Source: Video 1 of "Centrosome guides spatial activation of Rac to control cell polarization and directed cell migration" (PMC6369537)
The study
The authors use cultured human retinal pigment epithelial (RPE) cells to ask what the centrosome does in cell migration. They compare control cells lacking p53 (RPEp53−/−), which can still assemble centrosomes, with p53-null cells that also lack SAS6 or STIL, proteins needed for centriole duplication. p53 is removed in all lines because cells without centrioles are not viable when it is present.

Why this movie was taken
It is the control in a set of three movies, one per genotype, and shows RPEp53−/− cells. Cells express GFP-EB3, which labels the growing plus tips of microtubules. Single channel, one panel, spinning disk confocal, 100× objective, cells on fibronectin at 37°C. The display appears to be inverted, so that darker means more GFP-EB3 signal. One image every 2 s for about 2 min; the printed clock runs from 00:00 to 02:01, read as min:s. No scale bar is visible.

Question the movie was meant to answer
Where are microtubule plus ends growing in a control cell, in which directions, how fast, and for how long does each keep growing?

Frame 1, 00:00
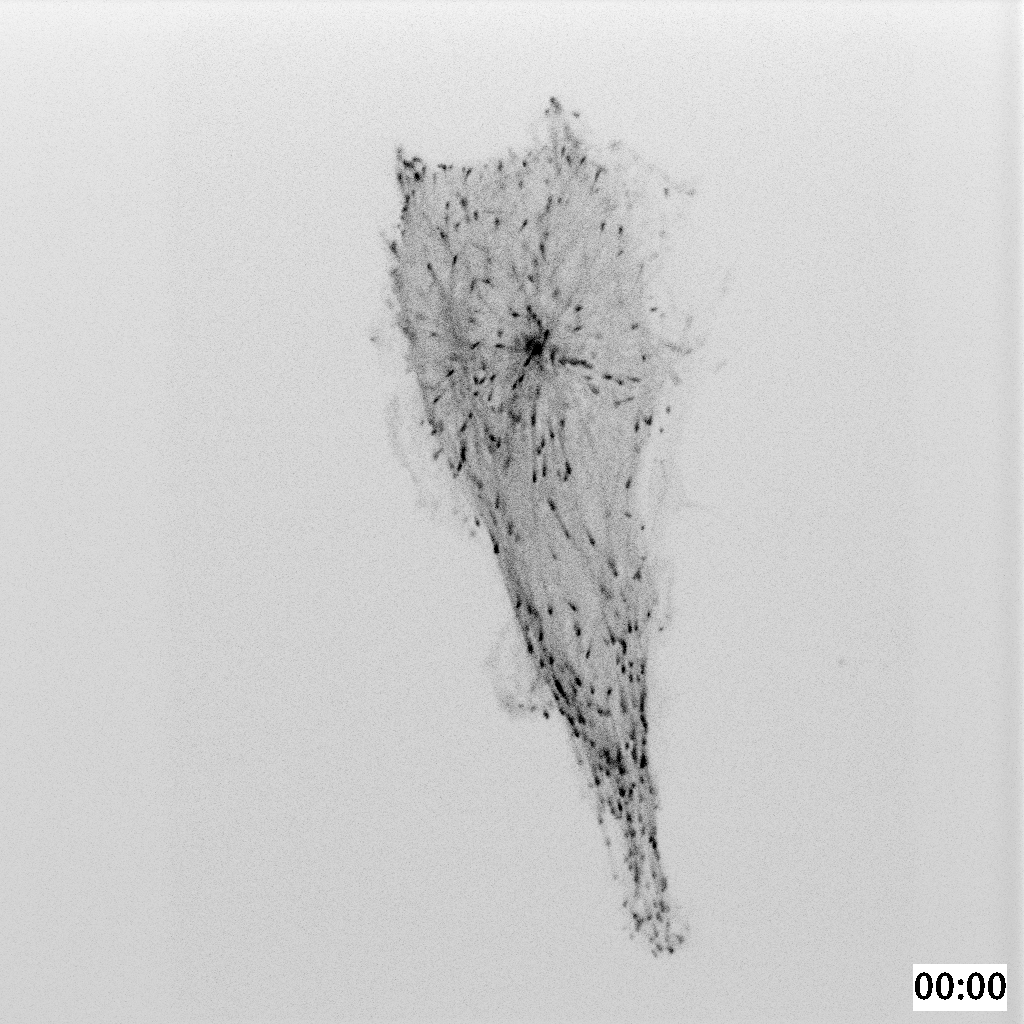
This RPE cell is running a microtubule array organised largely around one dominant centre, almost certainly its centrosome: GFP-EB3 comets and short streaks surround a single dense focus in the broad part of the cell, many pointing along its radii. From other work, γ-tubulin complexes at the centrosome nucleate microtubules, anchoring minus ends there while plus ends grow outward. EB3 recognises the GTP-like tubulin cap behind a growing plus end and leaves as GTP is hydrolysed, so each comet marks a microtubule elongating now; pausing or shrinking ones lose theirs. The faint fibres between comets are probably weak EB3 binding along the lattice.

The cell is polarised in shape, with a broad body and a long, tapering extension. The broad end is probably the front and the extension the tail, but one frame cannot show migration. Growing ends already occupy the whole cell, including the edge of the broad end and the tail's tip. In the tail they crowd together, aligned with its long axis, as expected where a narrow process confines microtubules.

The movie will test whether comets really move outward, and how fast and how long they grow. p53 loss alone leaves centrosome assembly intact, making this the baseline for cells lacking SAS6 or STIL.

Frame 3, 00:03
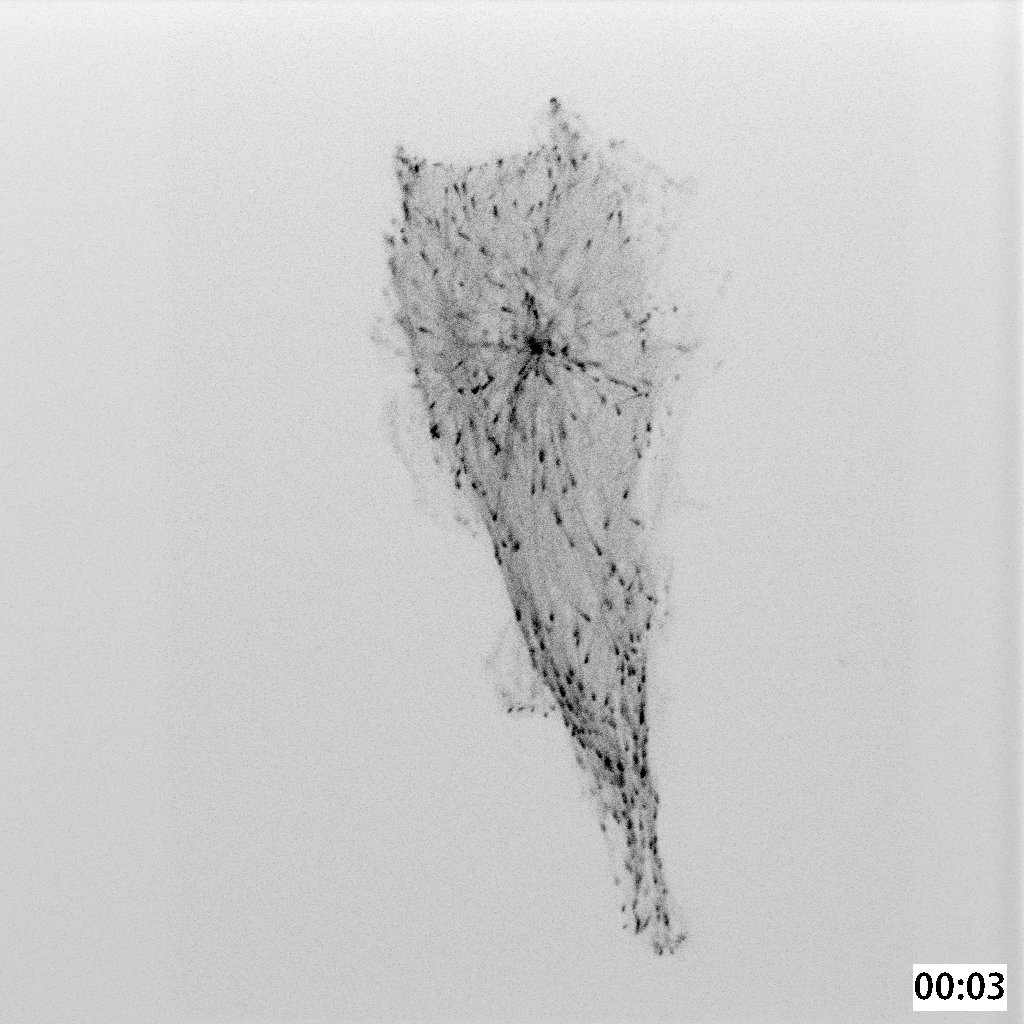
The plus ends are growing away from the centrosome, so the radial array seen at the start is one of outward polymerisation. Several comets between the centrosome and the tail advance tailward by similar small steps in successive images, while a neighbouring pair on the opposite side of the centrosome advances toward the broad edge. Uncapped or drifting EB3 particles would not be expected to move this way; each step is probably new tubulin added at the tip, with the EB3 zone renewing itself as older lattice loses it.

Growth is not uniform around the centrosome. Comets follow one another in a file toward one lateral edge, and the leading ones reach it by 00:03. Several microtubules probably share that path, perhaps as a loose bundle, fed by repeated nucleation.

A few comets also line up across the small protrusion beside the tail, so microtubules enter side extensions too. The centrosome and cell outline hold still, so cell movement does not explain the comet motion.

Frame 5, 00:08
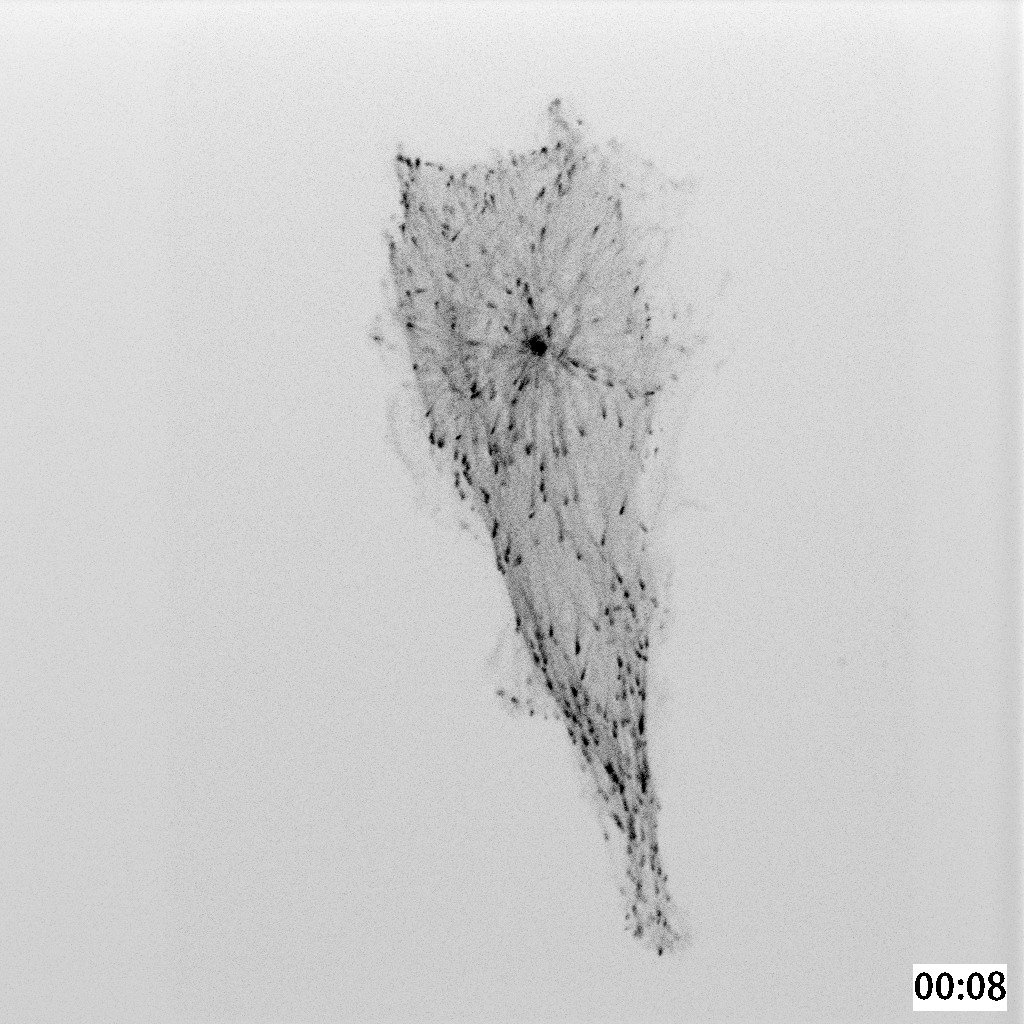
Individual plus ends now show persistent growth: several microtubules in the zone between centrosome and tail keep their GFP-EB3 comets across all three images and lengthen tailward along nearly straight paths. These tips therefore sustain their caps for at least five seconds. Some advance visibly less than others, so growth rate probably varies between microtubules, although there is no scale for an absolute speed.

Near the centrosome, the streak of comets pointing obliquely tailward breaks up and the inner end of the lateral file empties, while its outer comets remain spread toward the edge. Fewer new tips are therefore starting along those paths for the moment; that needs no special cause, since starts occurring independently and at random would also leave such gaps. The centrosomal focus becomes denser meanwhile, perhaps from newly nucleated plus ends not yet resolved as comets, though a small focus shift could do the same.

At the broad end, comets line up along the concave margin. Some microtubules probably turn and grow along the cortex there instead of stopping on contact. Comets also shift farther into the side protrusion.

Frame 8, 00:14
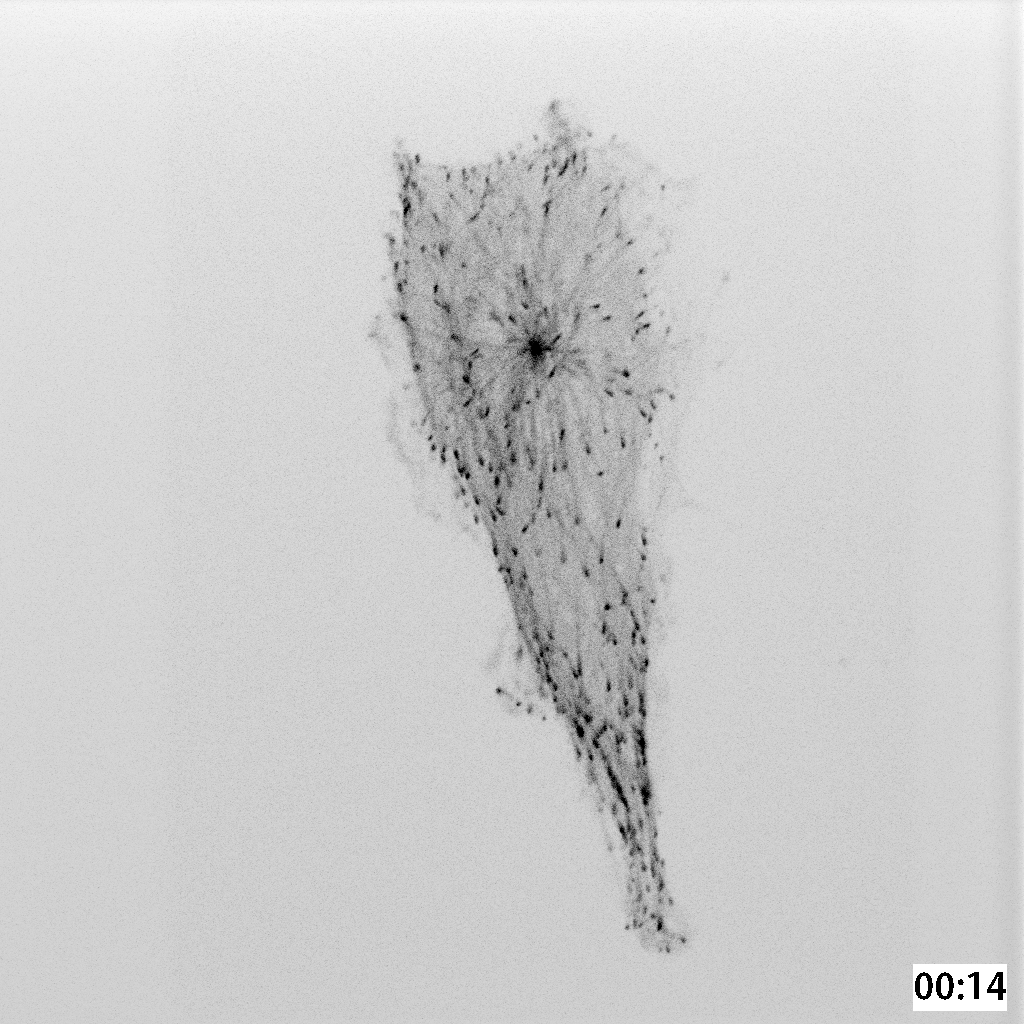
The centrosome is probably releasing a fresh set of growing microtubules. Its dense focus loosens into a small star, and by 00:14 short comets sit around it on several sides, including toward the broad end. That favours the earlier guess that unresolved new plus ends had thickened the focus, though a focus shift remains possible.

The lateral file is not refilled from the centrosome: its inner stretch stays nearly empty, while its outer comets scatter at the lateral edge. Some there point tailward, so those plus ends may be deflected along the cortex. At the concave margin the row of comets thins, probably as microtubules that reached it pause or undergo catastrophe and lose their EB3 caps.

In the middle of the cell, two neighbouring tips advance tailward without interruption for the full 6 s, one clearly farther than the other, confirming unequal growth rates. The side protrusion keeps comets at its tip, and the cell outline stays essentially still.

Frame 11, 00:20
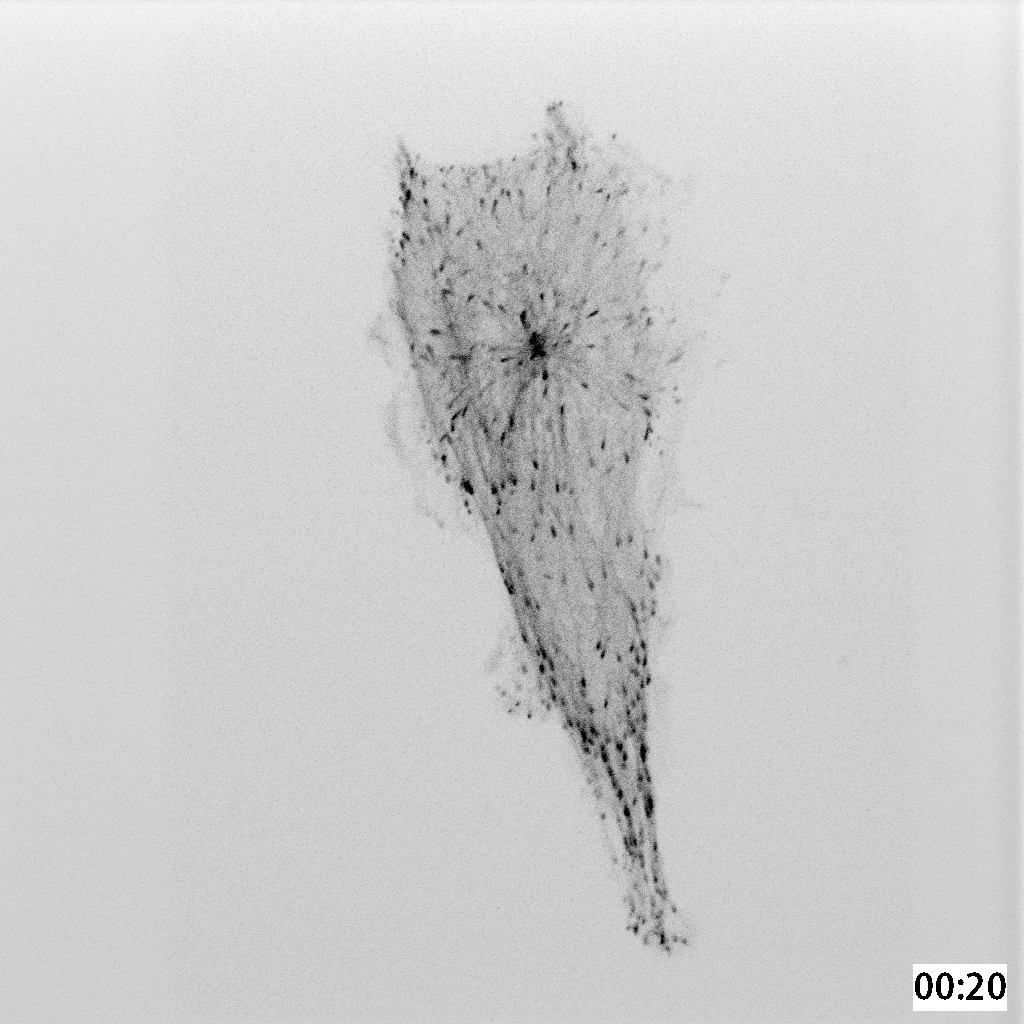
The centrosome is still launching microtubules: its focus becomes dense again, and by 00:20 distinct comets sit just outside it toward both the broad end and the tail. This recurrence strengthens the case for repeated nucleation, though regrowth of shortened microtubules would look the same.

Farther out, comets crowd into a dense clump near the lateral edge where the body begins to taper, while few occupy the stretch just tailward of it. Several plus ends have probably converged there along a shared bundle or the cell edge. They are still growing: the clump moves tailward as a unit, nearly as fast as free tips in mid-cell, so its comets are probably travelling side by side and overlapping rather than stalling against the edge.

On the opposite side, a file of comets advances tailward along the margin over the 6 s, and comets nearer the centrosome's level now point along the edge, supporting deflection there. Mid-cell has fewer comets, whereas the base of the tail holds a closely spaced parallel set, consistent with outward growth being channelled into the tail. Comets persist at the tail tip and side protrusion, so growth continues at the periphery.

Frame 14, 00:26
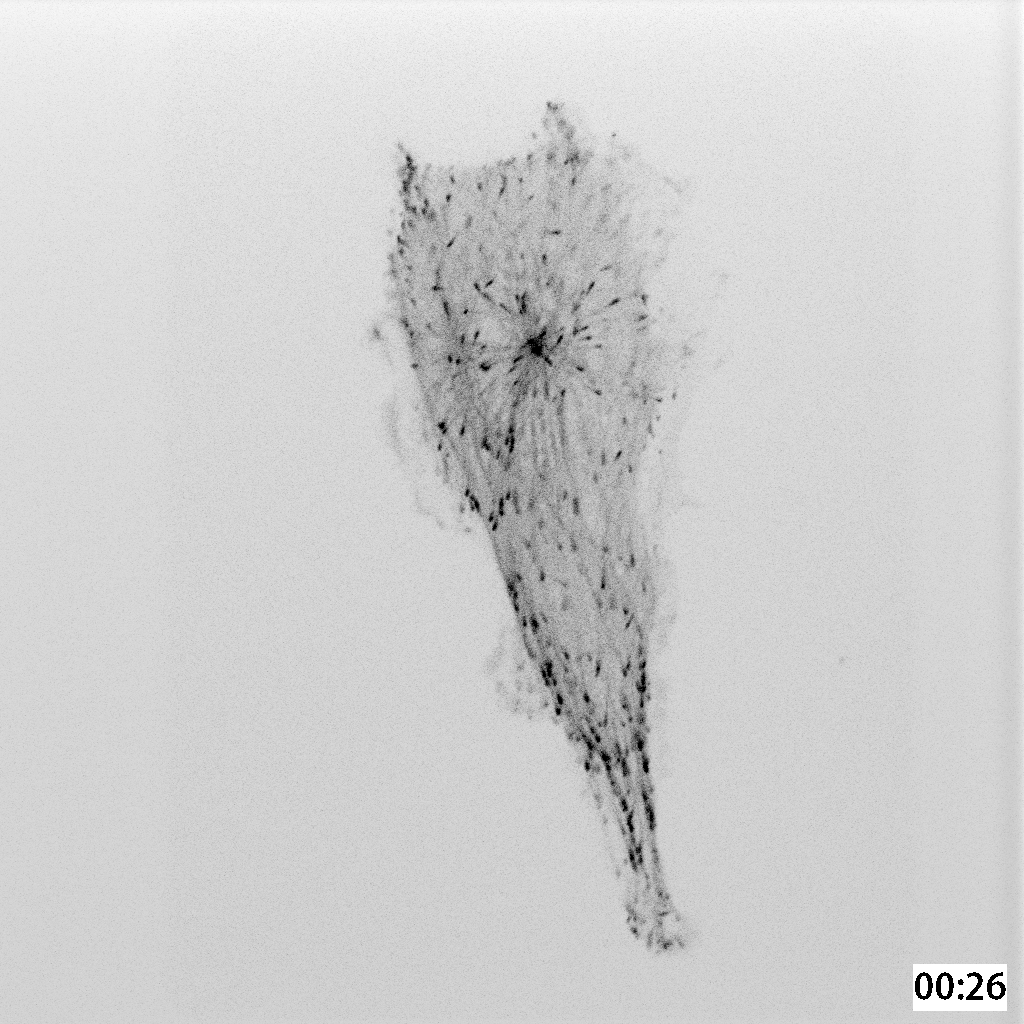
The centrosome keeps feeding an outward-growing array. Fresh comets have spread from its focus on several sides, including a fan toward the broad end whose members step outward over these 6 s. Comets also reappear along the lateral path that had emptied, so that path was only briefly short of new tips.

The clump at the start of the taper now resolves into several tailward-pointing comets. Most keep moving tailward at four fifths or more of the pace of mid-cell tips, while a few small comets next to the edge advance only about half as far. Much of that clump was therefore overlap of ends growing side by side, and only those nearest the cortex seem to be held back. Tailward of it, comets line the tapering margin, and the opposite margin's file reaches the tail base, so growth is funnelled along both edges.

The side protrusion, by contrast, loses most of its comets step by step. Its plus ends probably paused or underwent catastrophe after reaching the cortex, though a small focus change there could contribute. The tail tip dims only partly.

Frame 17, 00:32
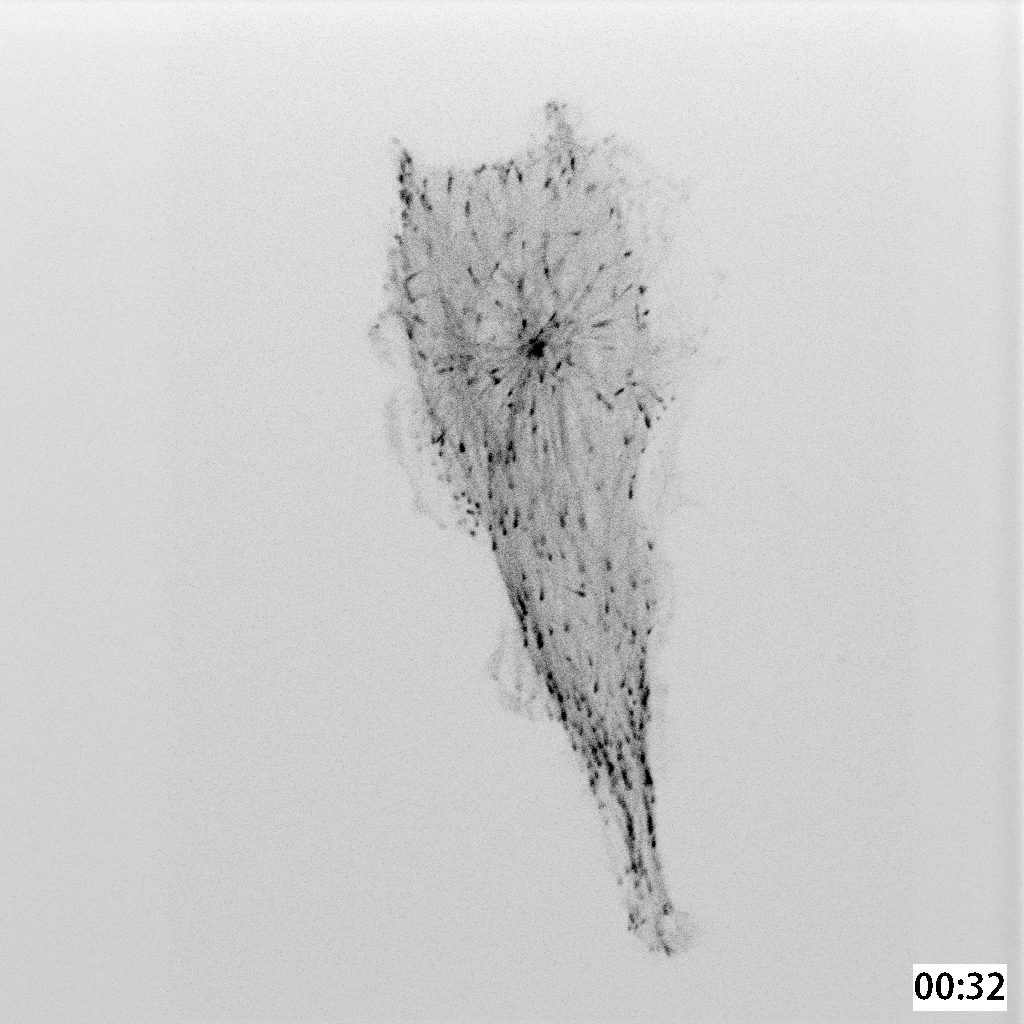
The centrosome keeps launching microtubules, and their plus ends now reach both ends of the cell. By 00:30 a short streak projects obliquely from the focus toward the broad end, and by 00:32 it has separated into comets, so several tips started along nearly the same path in quick succession. The earlier fan spreads farther out, and comets gather again at the concave margin, so arrivals have replaced those lost there.

Opposite the clump, comets running obliquely out from the centrosome's side reach the lateral margin, where others now point tailward, which supports deflection along the cortex. In the clump itself, comets near the edge break up into small dots that creep tailward at about half the pace or less of the larger comets just inside them. These edge ends are probably slowing or losing their caps against the cortex. One mid-cell tip grows crosswise, so alignment with the long axis is not strict.

The tail tip holds noticeably fewer comets than at 00:20, although the tail shaft stays crowded. Growth of some ends probably stops at the tip through pausing or catastrophe, though local defocus could contribute. The side protrusion remains nearly empty.

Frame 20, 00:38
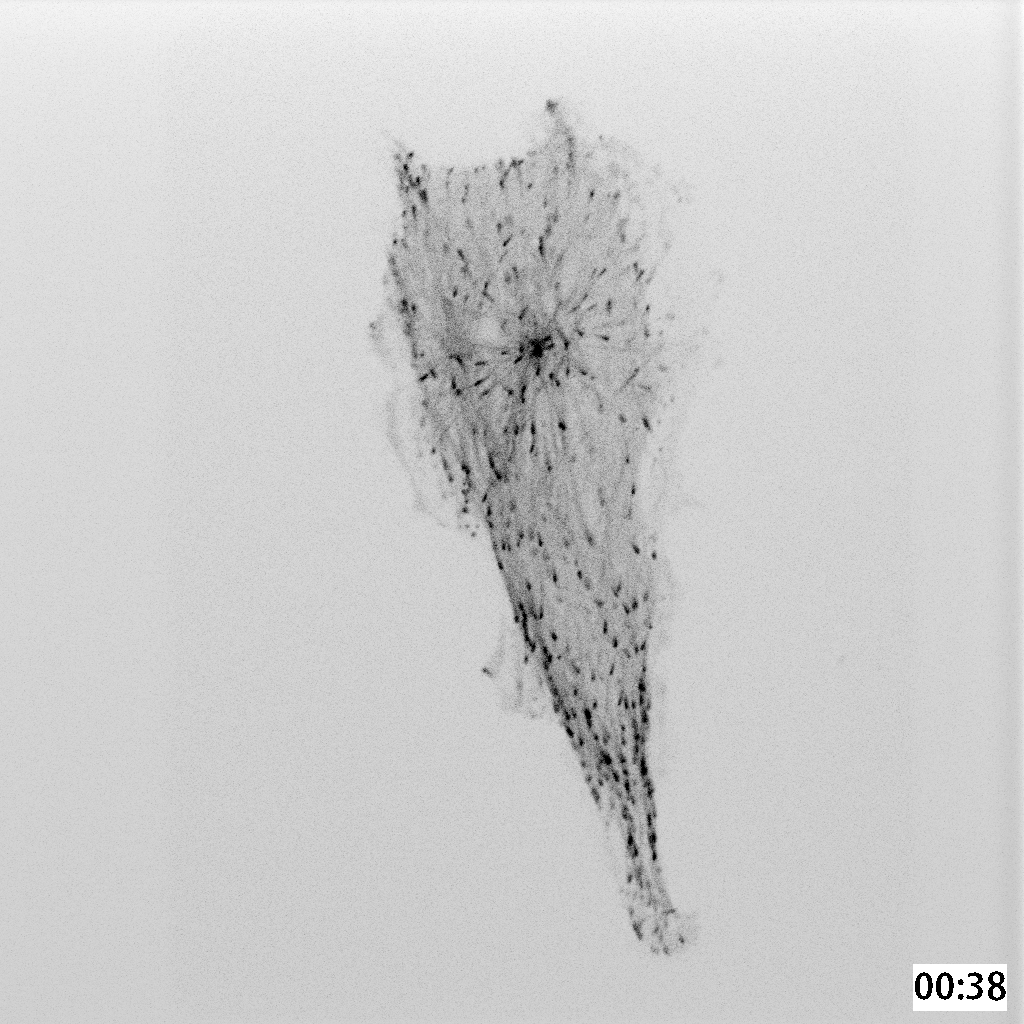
Microtubule growth is returning to places where it had just faded, so these losses were turnover of individual plus ends rather than lasting withdrawal of the array. The tail tip, whose comets had dropped to about half their earlier number around 00:32, regains most of them by 00:38, probably as arrivals from the crowded shaft. In the side protrusion, a GFP-EB3 spot builds up at the outer tip from 00:34 onward, and a similar one sharpens at the tip of the spike on the broad end. Plus ends have probably re-entered both, although local movement into focus could contribute.

The centrosome sustains this supply. By 00:36 a short arc of small comets surrounds one side of its focus, and by 00:38 comets radiate more widely, including a renewed fan obliquely tailward toward the lateral edge. Near the taper, the small dots at the edge become fewer while elongated comets follow behind them, which fits ends losing their caps and being replaced by newer growth. The cell outline and centrosome position barely change.

